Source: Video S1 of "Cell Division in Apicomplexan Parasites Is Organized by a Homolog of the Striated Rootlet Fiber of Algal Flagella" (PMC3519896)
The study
T. gondii is a single-celled parasite that multiplies inside host cells, in a compartment called the parasitophorous vacuole; two daughters are built within each mother cell. SFA proteins are relatives of proteins found at the base of algal flagella. The authors ask where they are in the parasite and what they do.

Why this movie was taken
To follow one of these proteins, SFA3, over time in living parasites. YFP was inserted at the parasite's own SFA3 gene, so green shows the SFA3-YFP fusion protein. No drug treatment is mentioned. Single panel with two vacuoles: the upper one holds four parasites, the lower one two. The thin white outlines are parasite outlines obtained from overlays with DIC images. Parasites grew in human fibroblasts at 37°C. Images were taken every 10 min; the caption says for 2.5 h, but the file has 22 frames, so the exact total is unsure. No clock is printed; the scale bar has no stated length. Not every parasite stays in focus in every frame.

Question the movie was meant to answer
Where and when is SFA3-YFP signal seen in each parasite, and does its shape or intensity change over time?

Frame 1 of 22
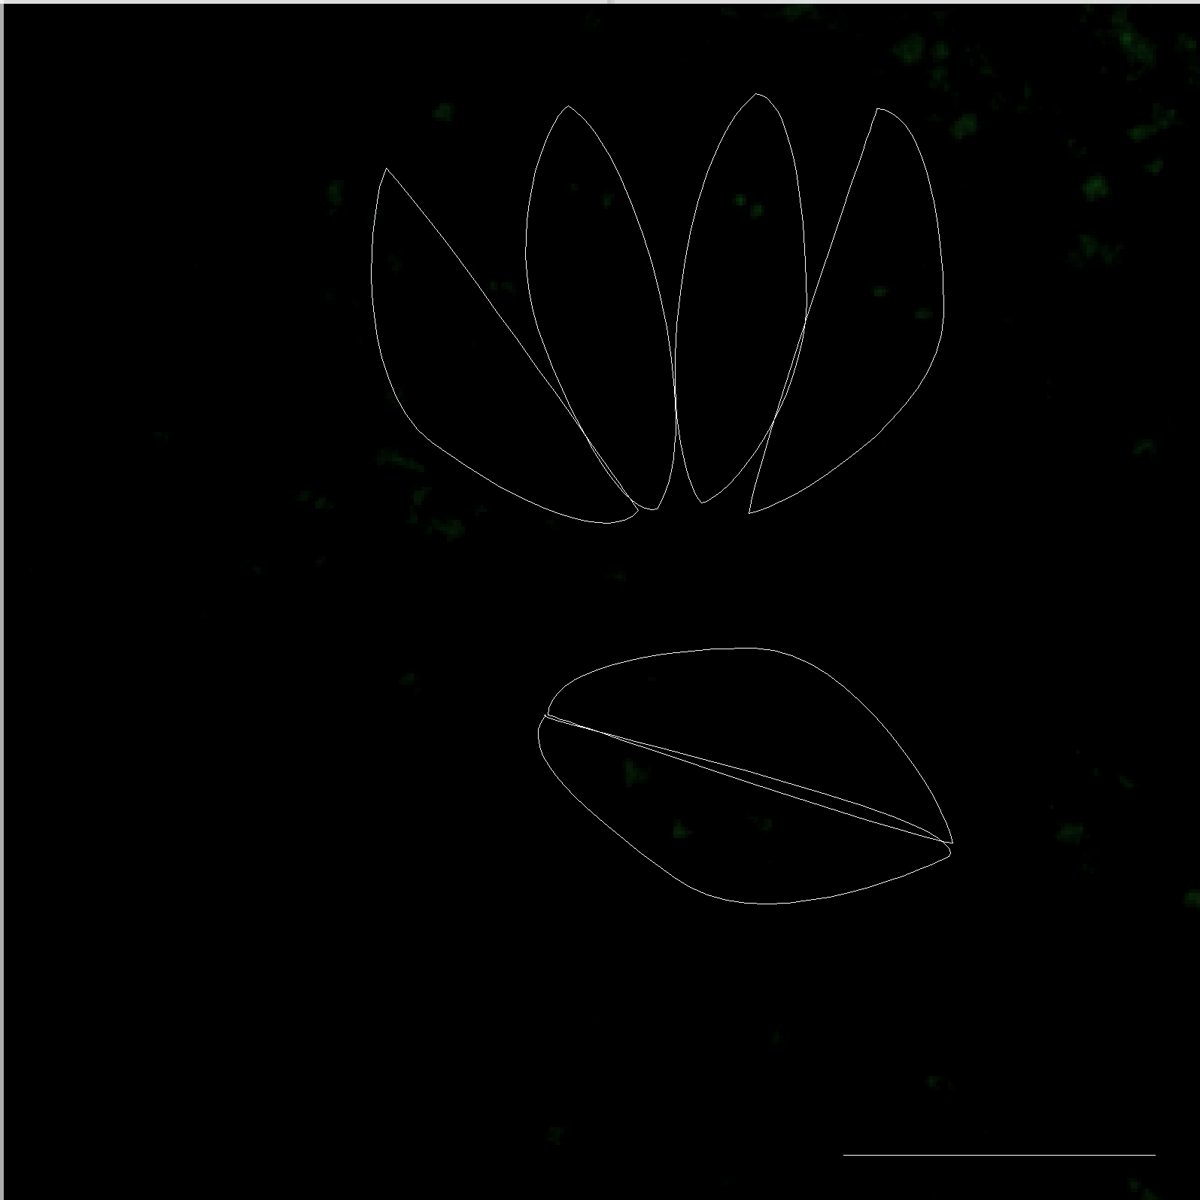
Toxoplasma multiplies by endodyogeny: the mother duplicates its centrosome, then assembles two daughters internally, each with its own apical complex and a cytoskeleton that extends rearward and encloses a nucleus and a share of the organelles. The mother's remaining cortex is later taken apart or reused. Each daughter must be built beside a centrosome, so something has to couple the two. Algal SFA relatives form fibers at basal bodies, making SFA3 a reasonable candidate. Because YFP is fused at the native SFA3 gene, the signal should follow the protein's normal timing and amount.

The four parasites of one vacuole fan out from a common point, probably their basal ends around a residual body, and the other vacuole holds a pair. These numbers fit two rounds and one round of division from single invaders, and sisters in a vacuole usually cycle nearly in step.

At this point, the parasites contain almost no assembled SFA3. A few faint specks, including close pairs in an inner parasite of the four and in one of the two, could be early SFA3 beside duplicated centrosomes. However, equally bright specks in the host cell, probably autofluorescence, leave that undecided. The simplest reading is that most are between rounds of daughter building, or only just starting.

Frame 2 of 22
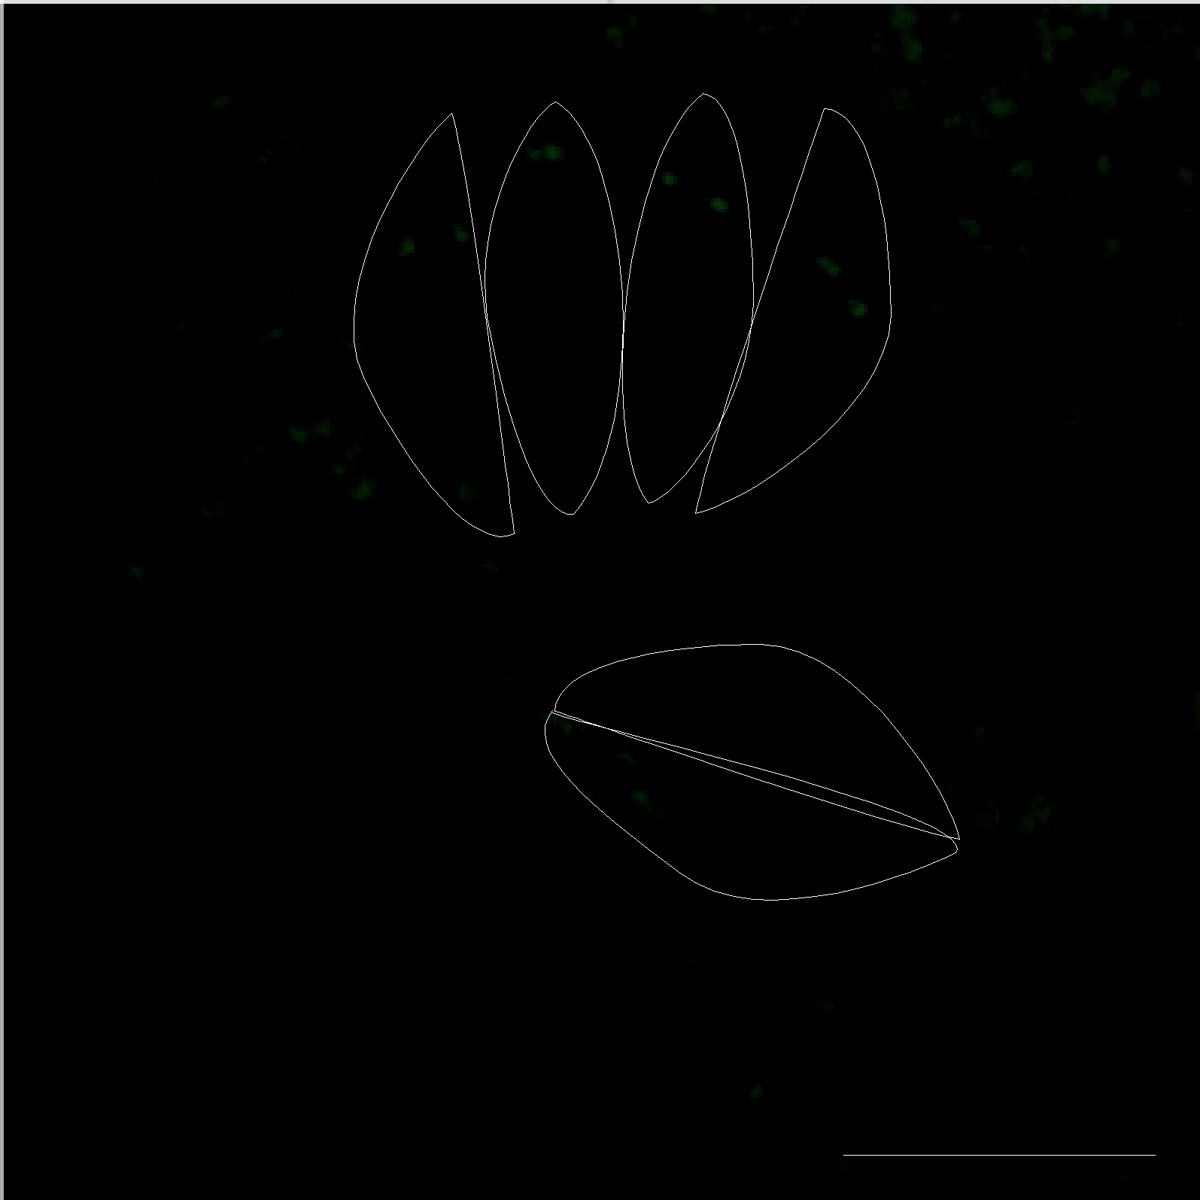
All four sisters in the larger vacuole now appear to be assembling SFA3 at two sites each, nearly in step, as expected if each mother is starting two daughters. Each holds two slightly brighter foci in the half away from the shared, probably basal, ends. In other work, duplicated centrosomes lie on the apical side of the nucleus when daughters begin to form, so these foci probably mark them, though no centrosome marker is shown.

In one inner parasite the foci have moved about three times farther apart, consistent with centrosomes separating. Its inner sister's pair looks closer together, perhaps because that parasite turned in depth.

The repeated pairing makes random autofluorescence unlikely here, and frame 1's faint specks in this vacuole, including the outer parasites, now look like early SFA3. The two-parasite vacuole shows no lasting pair, so its specks remain doubtful; it may be at a different cell cycle stage or out of focus.

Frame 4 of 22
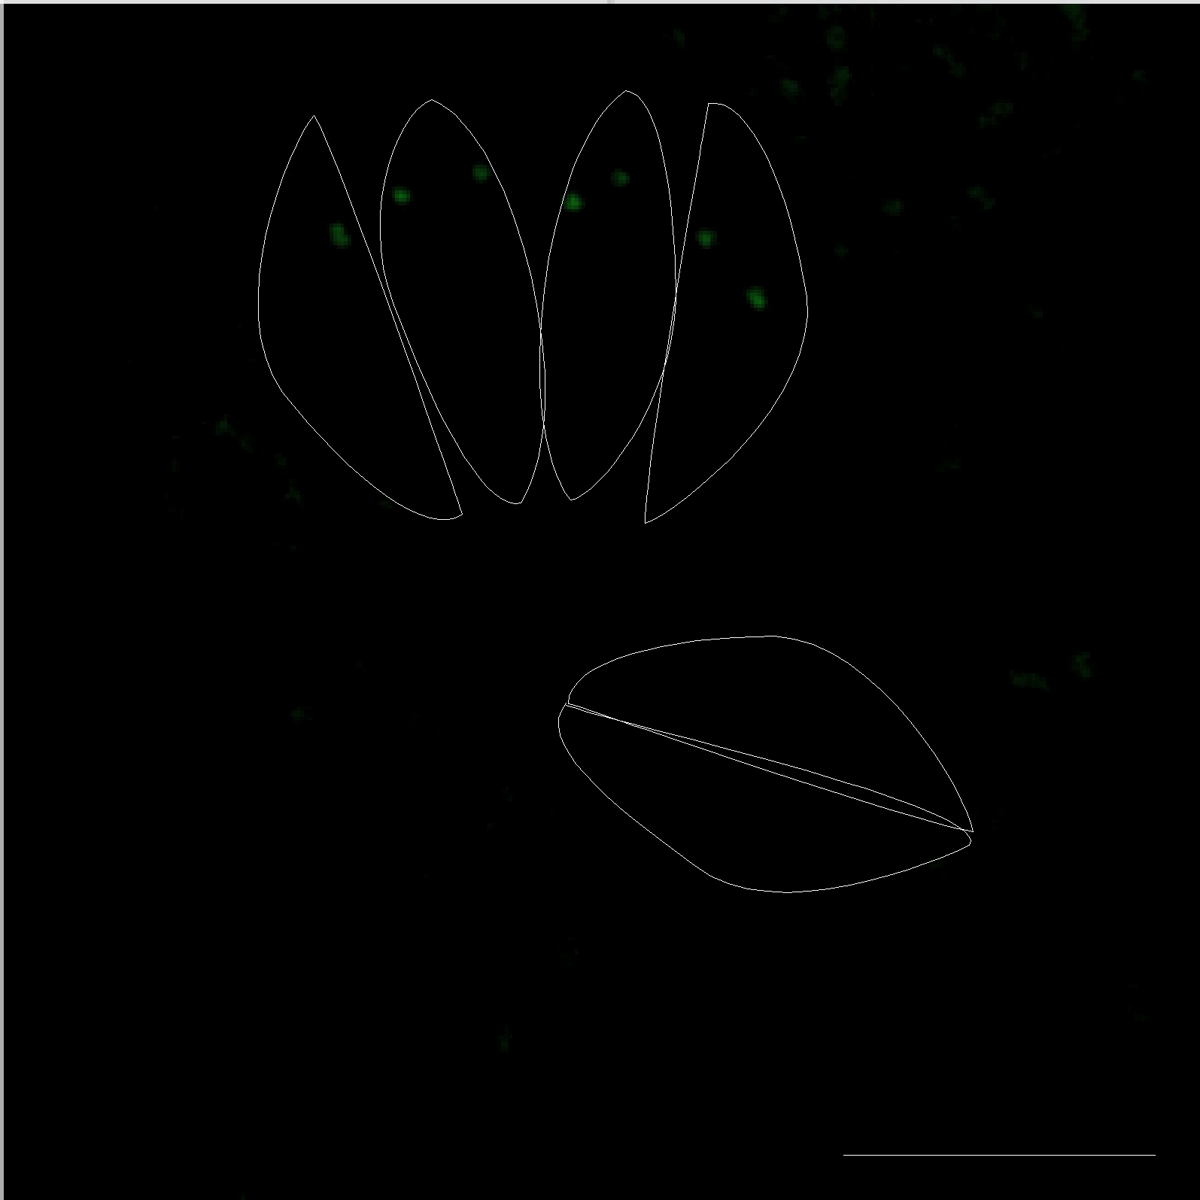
The four sisters are adding SFA3 at their paired sites, still nearly in step. Over about 20 min the foci have become brighter and more compact, while specks in the host cell have not, so new protein is probably assembling at fixed sites. This fits each mother building one SFA3 structure per future daughter.

Three mothers clearly keep two foci in the half away from the shared ends. The outer sister beside the pair's widest separation now shows one oval signal instead of two dots: either its foci overlap as the parasite turns, or one has left focus and the other is lengthening. One focus in the opposite outer sister is also slightly oval, a possible first hint of a short fiber.

Spacing is a poor measure of centrosome separation here: one inner pair has opened widely, but the other has changed tilt without widening, so the separation I inferred earlier could be partly rotation.

The two-parasite vacuole has lost its specks, favouring background there and an earlier or later cycle stage, unless it is out of focus.

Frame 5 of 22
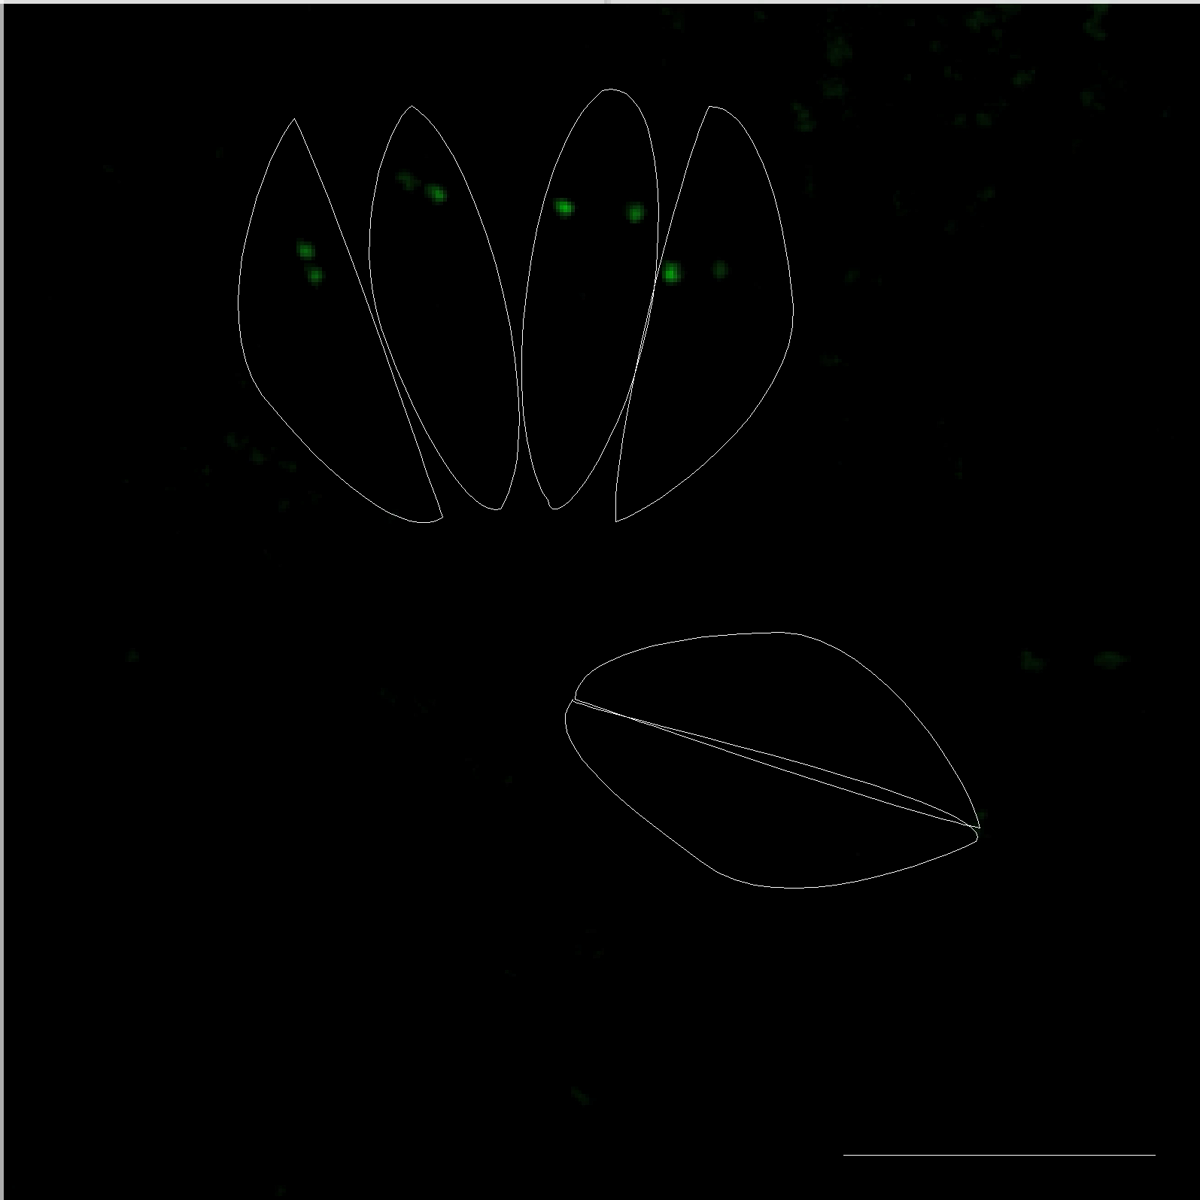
All four sisters now show two SFA3 foci each, consistent with every mother building one structure per future daughter. The outer sister that had a single oval signal now shows two dots side by side, so its foci had probably overlapped as it turned; a lengthening fiber is no longer needed to explain it.

SFA3 is still accumulating: the vacuole's summed signal has risen by about half in 10 min, and the brightest foci, in the other inner sister and its outer neighbour, exceed those of 10 min ago. Two sisters have one much dimmer focus, probably because it lies at a different depth, since loss of protein from only one site would be unexpected.

The inner pair that was widest has closed to less than half its spacing. Separated centrosomes would not be expected to come back together, so its opening was probably rotation. The other inner pair, whose early widening first suggested centrosome separation, has instead widened again, to about three and a half times its starting spacing, so real separation remains possible there. The foci remain compact, with no clear fibers, and the two-parasite vacuole still shows no assembled SFA3.

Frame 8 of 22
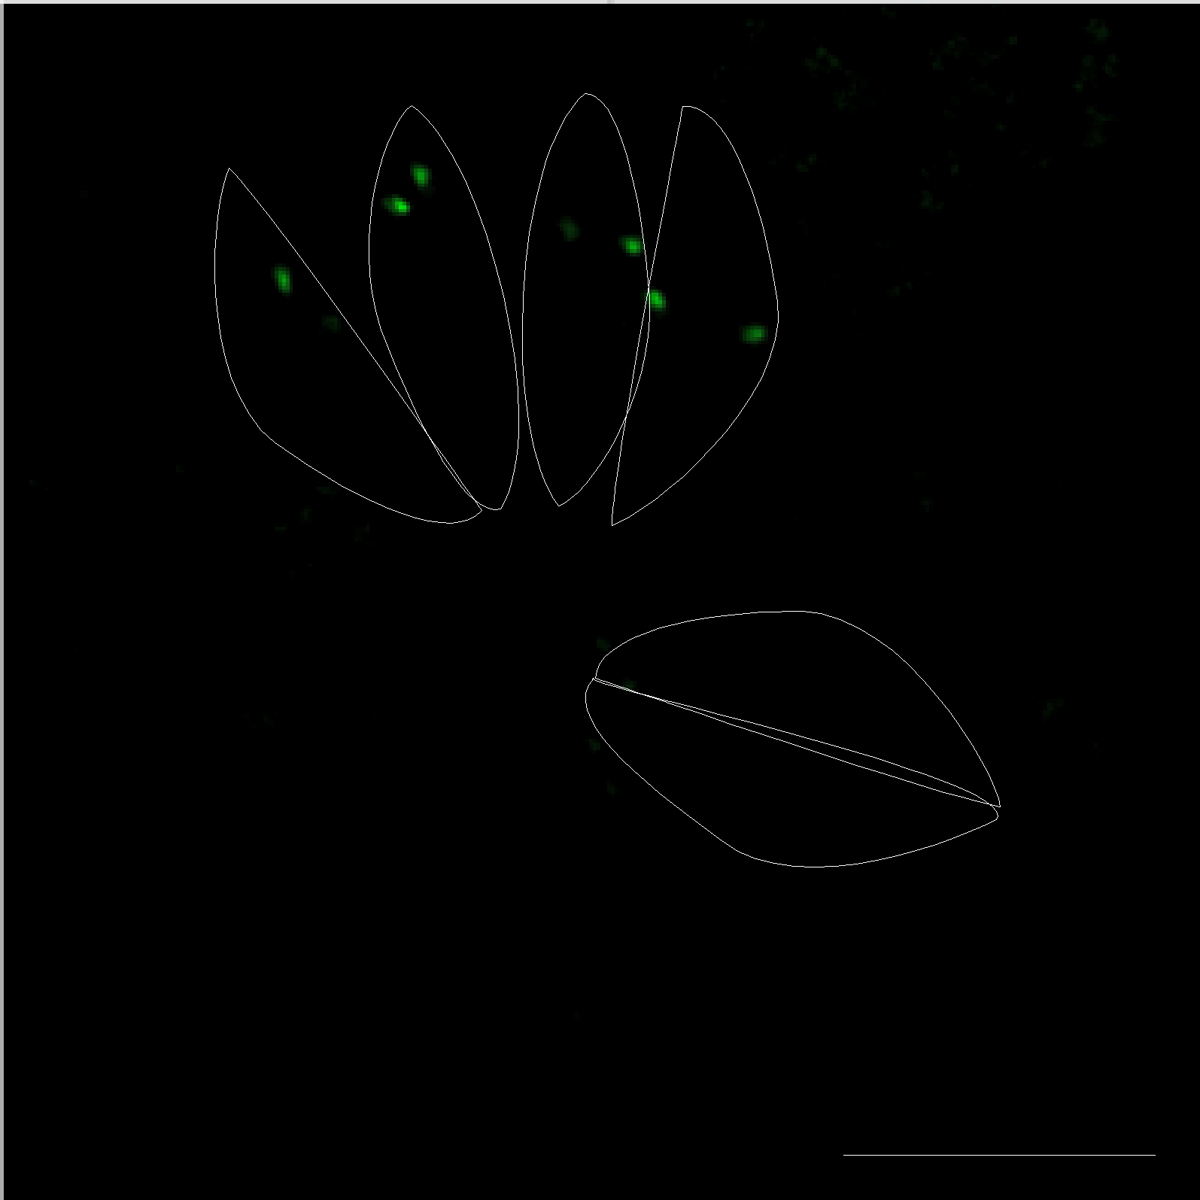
The SFA3 structures in the four sisters are probably starting to lengthen from compact dots into short fibers. Several foci are now oval, most clearly in one outer sister and its inner neighbour. Their long axes point in different directions, so stage drift is unlikely to be the cause, though at this resolution the fibers are only a few pixels long. Fiber growth from a fixed site would fit the algal relatives, which form fibers at basal bodies.

In both outer sisters the two foci have moved to about twice their earlier spacing, fairly steadily in one over the first 20 min and later in the other. That could reflect the two daughter assembly sites moving apart, but tilt remains possible, since the inner pairs show little net widening.

Two previously dim foci have brightened while others have dimmed, supporting depth as the cause rather than loss of protein. The two-parasite vacuole may just be starting its own SFA3 assembly: four very faint specks now lie in a row there, the number expected for two mothers with two sites each. They are no brighter than host-cell autofluorescence and the outlines sit to one side of them, so they must persist to count.

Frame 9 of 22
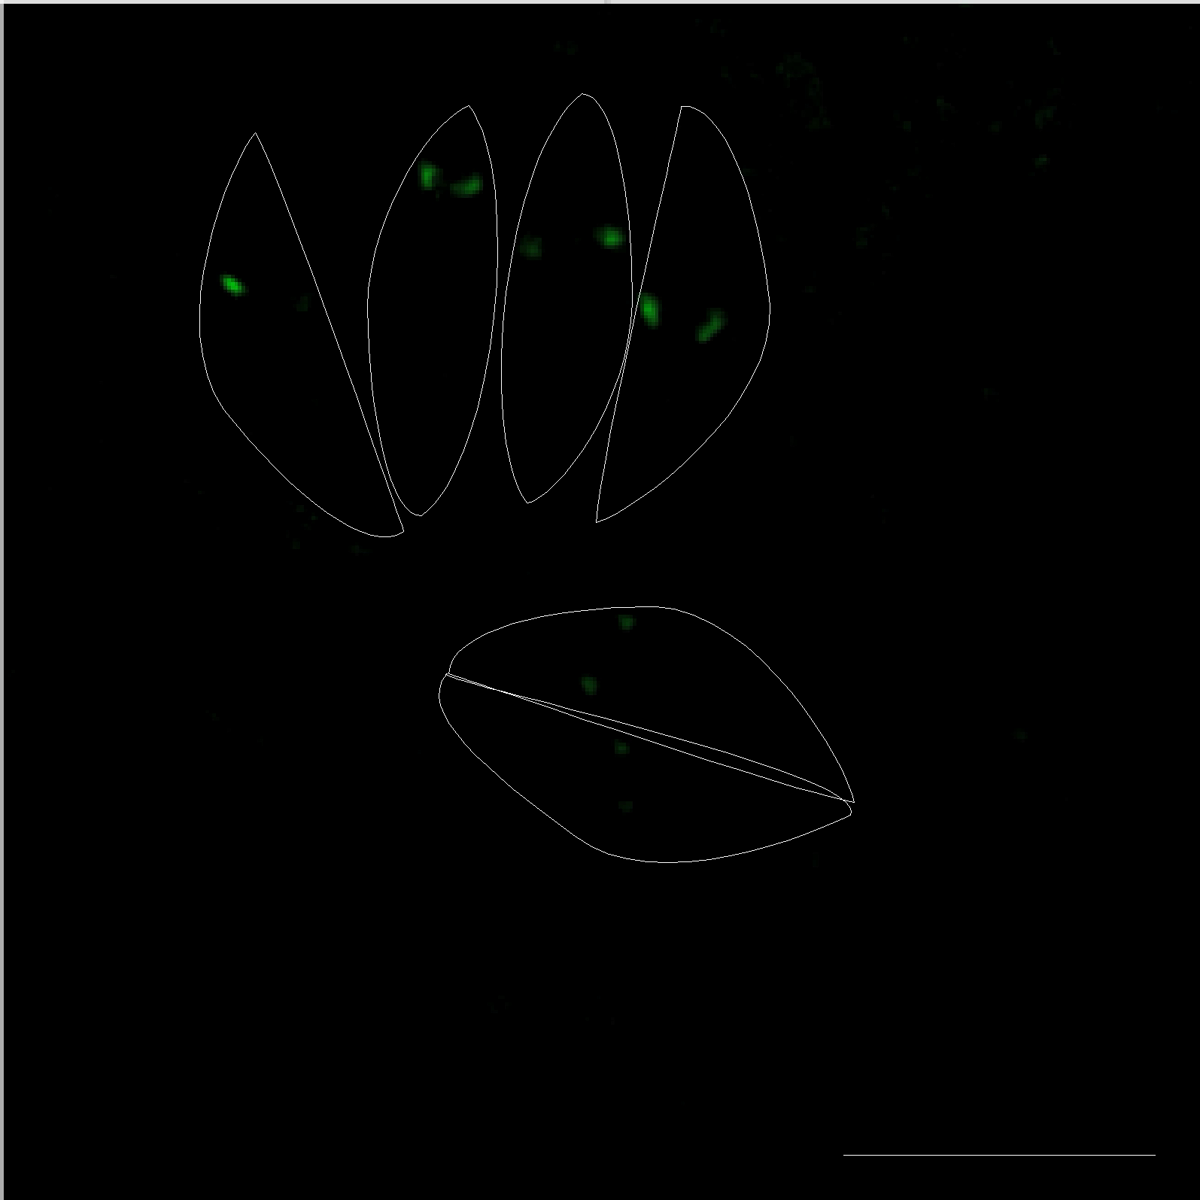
The two-parasite vacuole is now clearly starting its own round of SFA3 assembly, with two dim, compact foci in each parasite near mid-length. They lie in almost the same places as the faint specks of 10 min ago and together are about three times brighter, so those specks were probably the onset. This two-per-mother pattern repeats what the four sisters showed at the start, so the two vacuoles run on separate schedules while sisters stay nearly in step.

In the four-parasite vacuole, SFA3 now more clearly forms short fibers. One structure in an outer sister has become a slightly bent rod, and one in an inner sister is also drawn out. The rod is dimmer than the earlier dot, perhaps because it now lies flatter to the view, so rotation may add to the apparent growth. The outer sister's pair has also closed by more than a third, making its earlier widening look mostly like tilt.

